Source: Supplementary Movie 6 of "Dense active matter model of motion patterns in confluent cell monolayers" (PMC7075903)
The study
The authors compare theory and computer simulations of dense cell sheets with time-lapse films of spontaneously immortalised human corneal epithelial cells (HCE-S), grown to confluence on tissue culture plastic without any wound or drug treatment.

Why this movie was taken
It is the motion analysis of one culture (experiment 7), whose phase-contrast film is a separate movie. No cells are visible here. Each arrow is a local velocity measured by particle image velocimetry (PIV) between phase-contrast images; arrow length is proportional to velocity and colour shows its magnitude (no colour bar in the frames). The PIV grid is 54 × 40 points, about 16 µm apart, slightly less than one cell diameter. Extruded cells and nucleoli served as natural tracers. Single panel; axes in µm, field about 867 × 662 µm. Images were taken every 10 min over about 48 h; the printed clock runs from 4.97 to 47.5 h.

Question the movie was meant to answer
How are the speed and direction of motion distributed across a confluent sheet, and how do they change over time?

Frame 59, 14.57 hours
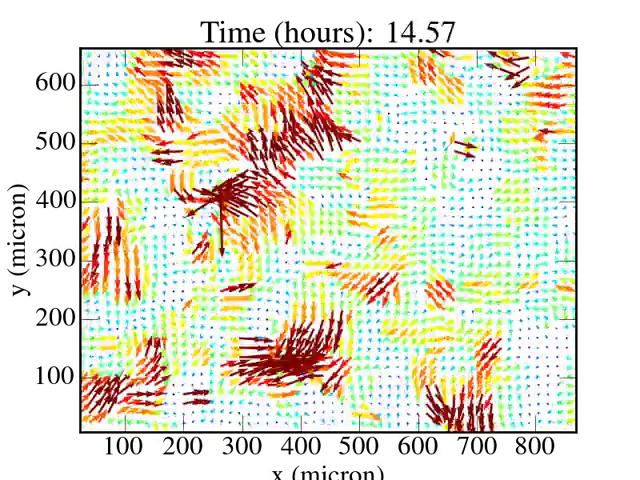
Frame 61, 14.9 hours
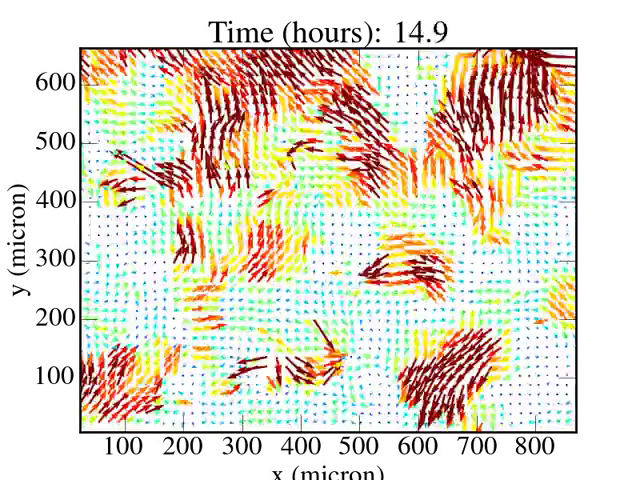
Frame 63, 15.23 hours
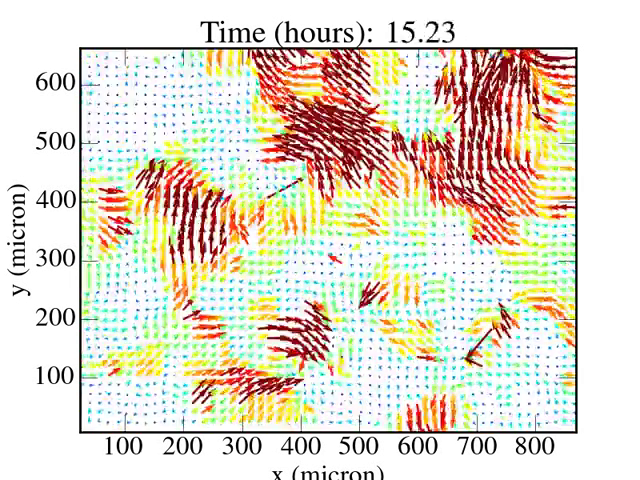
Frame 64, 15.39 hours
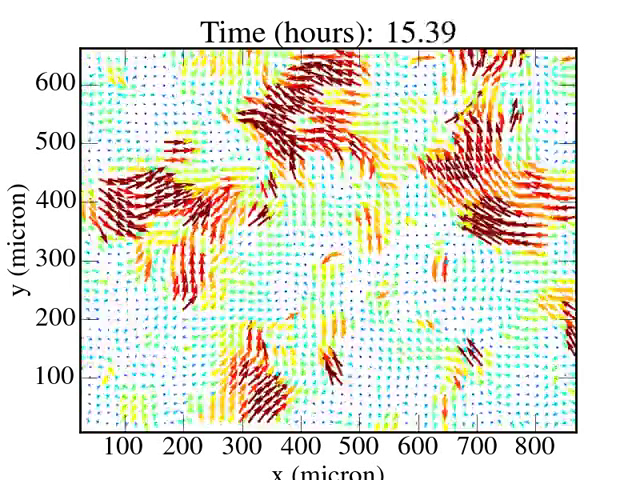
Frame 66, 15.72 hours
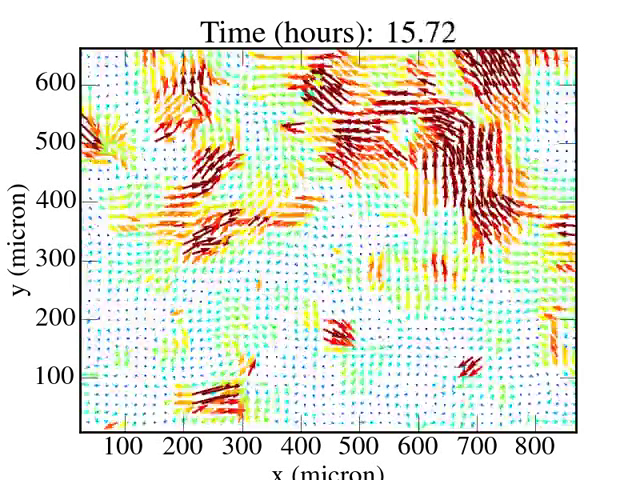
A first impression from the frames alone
Group headings seem to turn mostly one way, suggesting collective chirality. Seen, drawing on the notes: many local headings turn counterclockwise on the plot. Examples are up to left on the right at 15-18 h; rightward to upward beside the extruded cells at 15.4 h; down-left to down-right in the upper left at 18.4-18.7 h; down to right there at 20-21 h; down to down-right to rightward on the right at 21.4-24.8 h; left to down on the right at 29.6-30.1 h; up-left to left on the right flank near 42.4 h; and up-left to left at 47.5 h. Fewer described turns are clockwise, such as rightward to down in the lower left at 13 h and up to right on the left flank at 15.4 h. The notes do not consider handedness. Established: actin organisation and cell collectives can be intrinsically chiral, and a bias can appear on confining patterns. Inference: a weak chiral torque could make shared polarity rotate, explaining gradual turning without an outside cue. The sample is small and chosen by description, nearby turns are not independent, and a slow rotating stage drift could mimic it. The notes say the plot is flipped against phase contrast, so the true sense would be clockwise there.

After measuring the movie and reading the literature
No consistent handedness in turning cell groups
In one film of a corneal cell sheet, moving groups do not turn mostly counterclockwise on the plot: fast patches turned that way 25 times and the other way 38 times, and no turning bias stands clear of chance once several hours are treated as one sample.

A cell sheet with a handed cytoskeleton might let its moving groups veer consistently to one side. The first reader listed turns in Movie 6 that looked mostly counterclockwise. The test this most needs, other cultures, cannot be run: the supplement films one culture.

Movie 6 shows only arrows, so I measured velocity again from the phase-contrast film of the same culture. The two match once one is flipped top to bottom in 7 of 7 frames checked. The reader's remark that the true sense would be reversed is right.

Of seven listed counterclockwise turns that I could place, three turn clearly that way by 27-36°, one starts so and becomes erratic, two net almost nothing, and one goes the other way; both clockwise exceptions hold. Tracked fast patches turn counterclockwise 25 times and clockwise 38 times, evening out to 11 and 12 for the longest-lived. Mean vorticity is zero within error, and flow paths bend equally to both sides.

Comparing each point's velocity with its later velocity gives a mixed answer. Over 10-20 minutes directions turn about 1° per 10 minutes clockwise on the plot, against the claim. Over 2-4 hours, when little memory of direction is left, the sign leans with the claim. In the reader's part of the film that lean reaches p 0.016 with two-hour blocks but 0.081 with four-hour blocks, and neither half of that part shows it alone with four-hour blocks. The short-lag lean gives corrected p 0.032 and 0.080 for the same two block lengths. The movie's own arrow pixels show the same two leanings, with corrected p 0.366. A steady torque should not change sign with lag. Three simulations without handedness show no significant bias.

The test has limits. Rotation of 10°/h added to the data is detected, but 3 or 6°/h is not, so perfect symmetry is not proven. The short-lag lean is weaker in the second half of the film and differs between alternate frame pairs; chance or an acquisition effect is the likelier source.

The paper does not address handedness in the parts I read. Its model has symmetric directional noise, and Figs 1 and 4 show nothing that could reveal it. The nearest paper I opened finds T84 colonies rotating either way equally often, while single Caco-2 cells rotate one way.

Seen: turns of both senses in one culture. Inferred: random reorientation. Untested: any role of actin chirality. The deciding test is the same correlation in the other filmed cultures of Fig. 4.

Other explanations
1. Weak chiral torque in the reported sense. For: long-lag lean, frames 59-258 integrated p 0.016 (2 h blocks). Against: p 0.081 with 4 h blocks, 5 of 9 blocks positive at 2 h; p 0.252 and 0.377 in the two halves of that window (4 h blocks); wrong sign at 10-20 min, patch counts 25:38, no vorticity or curvature. About 4%.

2. Short-lived bias of the opposite sense. For: 10 of 11 four-hour blocks share the sign at 20 min; same in author arrows and in three PIV window sizes; clearest where extruded cells are few (uncorrected p 0.001); absent in 3 of 3 simulations. Against: corrected p 0.080 (4 h blocks) and 0.366 in the arrow pixels; second half alone not significant (p 0.19, 0.12); fastest arrows not significant; alternate frame pairs differ (0.0025 ± 0.0045 vs 0.0181 ± 0.0046, phase sense); gone by 1 h. About 5%.

3. Stage drift or acquisition effects. The field mean itself turns (clockwise on the plot, 0.039 at 10 min, 0.147 at 2 h), opposite to the claim, so drift cannot have produced it. Removing mean and affine motion leaves both leanings. Non-uniform effects are not excluded: about 6%.

4. Mirror-image plotting: shown (7 of 7 frames); it reverses the stated sense but makes no bias.

5. Video compression of Movie 5: the author arrows show the same even/odd trend (-0.0075 ± 0.0054 vs -0.0209 ± 0.0057), so unlikely.

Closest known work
Nearest opened: PMC9943890, T84 colonies rotate collectively, clockwise and counterclockwise equally likely; it notes that asymmetric rotation in confluent MDCK cells has been reported elsewhere and attributed to chirality (that paper not opened). Same: epithelial rotation sense counted, no net handedness. Differs: freely expanding discs, not an open confluent corneal sheet. What is left as new here is only a null or inconclusive handedness measurement in one such sheet.

PMC12387757 (opened): isolated Caco-2 cells always rotate nucleus and cytoplasm clockwise through actomyosin. Same: intrinsic epithelial chirality. Differs: single cells, strong effect. Its reference list includes theory of chirality-driven epithelial migration (Sato 2015, Yamamoto 2020) and handed cell collectives (Tee 2023), none opened.

PMC6131553 (opened by keyword): collective migration in confluent keratinocytes; no handedness in the passages returned.

PMC9729015, PMC10942803, PMC12677580: abstracts only; cell-type-specific biases on micropatterns. PMC7075903 (source): no chirality found.

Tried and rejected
- Antisymmetric correlation with and without field mean, bootstrap and sign-flip nulls, 2 h and 4 h blocks, 30 lags with correction. An earlier corrected p of 0.024 used 18 lags and 2 h blocks; the stricter test gives 0.080.
- Following tissue rather than fixed points: same pattern.
- Fast arrows and frames 59-258: same short-lag sign; arrows >25 µm/h not significant.
- Affine drift removal, low-pass, high-pass, unit headings. Affine removal gave an uncorrected p 0.023 at 3 h in the reader's sense with 2 h blocks, but integrated p 0.209 with 4 h blocks. Low-pass fields: nothing at or below p 0.05 beyond 20 min.
- PIV windows of 48 and 100 px.
- Extruded cells as the source: the short-lag signal is weakest where they are many.
- Even/odd frames for compression.
- Splits: second half and all thirds but one (first third, 20 min, p 0.015) not significant; both halves of frames 59-258 not significant with 4 h blocks.
- Injected rotation: 3 and 6°/h not detected after correction, 10°/h detected. The long-lag statistic barely responds to steady rotation, so it is a poor detector of a constant torque.
- Reader's 15.4 h 'beside the extruded cells' turn: not measured.

